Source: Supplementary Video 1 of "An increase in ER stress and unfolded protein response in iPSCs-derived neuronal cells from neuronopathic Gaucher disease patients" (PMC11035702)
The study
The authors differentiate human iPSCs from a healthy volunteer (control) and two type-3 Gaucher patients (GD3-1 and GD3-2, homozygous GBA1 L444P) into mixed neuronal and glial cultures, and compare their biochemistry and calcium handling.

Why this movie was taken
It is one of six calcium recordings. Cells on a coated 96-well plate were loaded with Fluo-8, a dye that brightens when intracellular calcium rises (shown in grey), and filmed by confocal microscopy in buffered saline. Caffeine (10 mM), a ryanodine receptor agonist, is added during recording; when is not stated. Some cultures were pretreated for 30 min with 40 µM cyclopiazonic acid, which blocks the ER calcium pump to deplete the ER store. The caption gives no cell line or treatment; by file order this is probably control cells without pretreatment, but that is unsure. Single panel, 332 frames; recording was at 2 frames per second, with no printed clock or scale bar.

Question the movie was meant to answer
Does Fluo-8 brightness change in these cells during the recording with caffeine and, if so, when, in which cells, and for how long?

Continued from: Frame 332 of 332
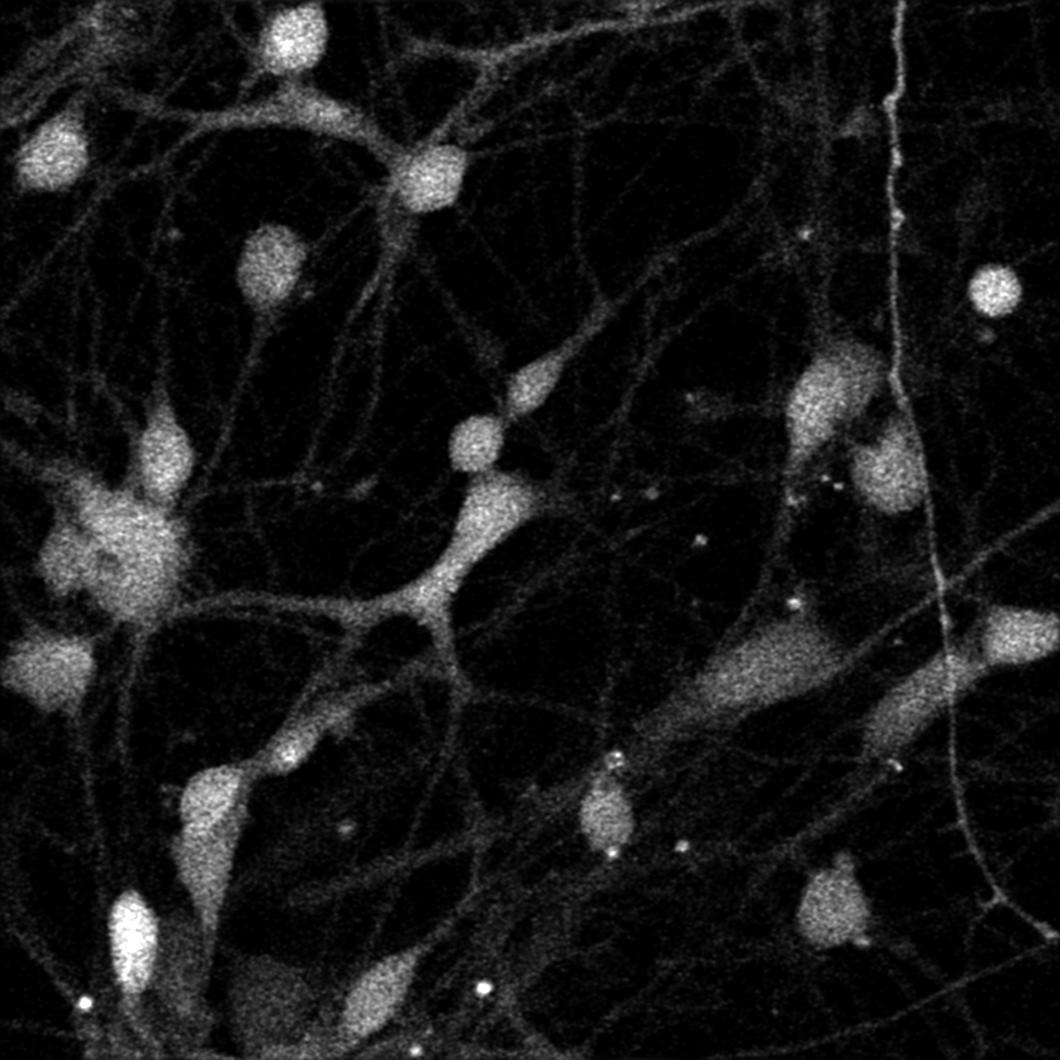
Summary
Resting neurons and glia keep cytosolic calcium low with SERCA, plasma-membrane pumps and exchangers. Channel entry or ER release, including ryanodine receptor release, raises it, and Fluo-8 reports the balance. The field is jolted at about 5-8 s, probably by the caffeine addition; the five companion recordings show similar jolts, some weaker, at about 7-13 s.

At about 8 s most somata brightened slightly, typically by 7%, and faded back over the next 40 s or so. Two responded strongly from that moment: the soma at the field edge rose about 70% by about 20 s and was back near its start by about 110 s, its process following it; the spindle-shaped soma saturated by 12 s and declined from about 35 s. Swellings on the beaded neurite brightened and rounded for about 15 s.

Later events were single. The spindle-shaped soma rose again at about 57 and 143 s, with a further climb after 160 s. The branched cell, after a weak early rise, rose from 84 s throughout its arbor, peaked near 99 s and largely recovered. One long process brightened at about 21, 86 and 158 s.

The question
Yes, Fluo-8 changes. Compare frame 10 with 22 and 38 for the early responses, 114 with 122 and 285 with 301 for the spindle-shaped soma's returns, 166 with 199 for the branched cell, and 38 with 50 for the long process. Strong rises last tens of seconds; only about one cell in seven exceeds 20% within 30 s of the jolt. In two companion recordings (Videos 3 and 5) about nine in ten do, so this culture responds weakly by comparison.

The timing supports a caffeine response in the early responders. It does not prove one: the small shared brightening could be partly focus or an effect on the dye, and no vehicle addition is shown. The late rises may be spontaneous or caffeine-promoted. Cell line and pretreatment are not stated.

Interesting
First, the spindle-shaped soma rose repeatedly, at irregular intervals. In fish retinal horizontal cells 10 mM caffeine evokes repeated releases that need calcium entry to refill the store (PMC4053414); recurrent firing is the alternative. Ryanodine, calcium-free saline or tetrodotoxin would separate these.

Second, the branched cell and the long process rose within about a second of each other at 86-88 s, while the small round cell touching the branched cell stayed silent. Shared synaptic input could explain the first; lack of functional gap junctions, immaturity or poor health the second. The timing is clear, the cause is a guess. Paired recording, synaptic blockers and dye transfer would test it.

Third, the beaded neurite's swellings brightened up to twofold just after the jolt while its shaft did not, then relaxed. Fluid pressure alone can induce reversible axonal varicosities through TRPV4 calcium entry, although recovery there takes over 20 min (PMC7886671), so caffeine-evoked release in the varicosities is also plausible. A vehicle addition, and TRPV4 or ryanodine receptor block, would tell them apart.

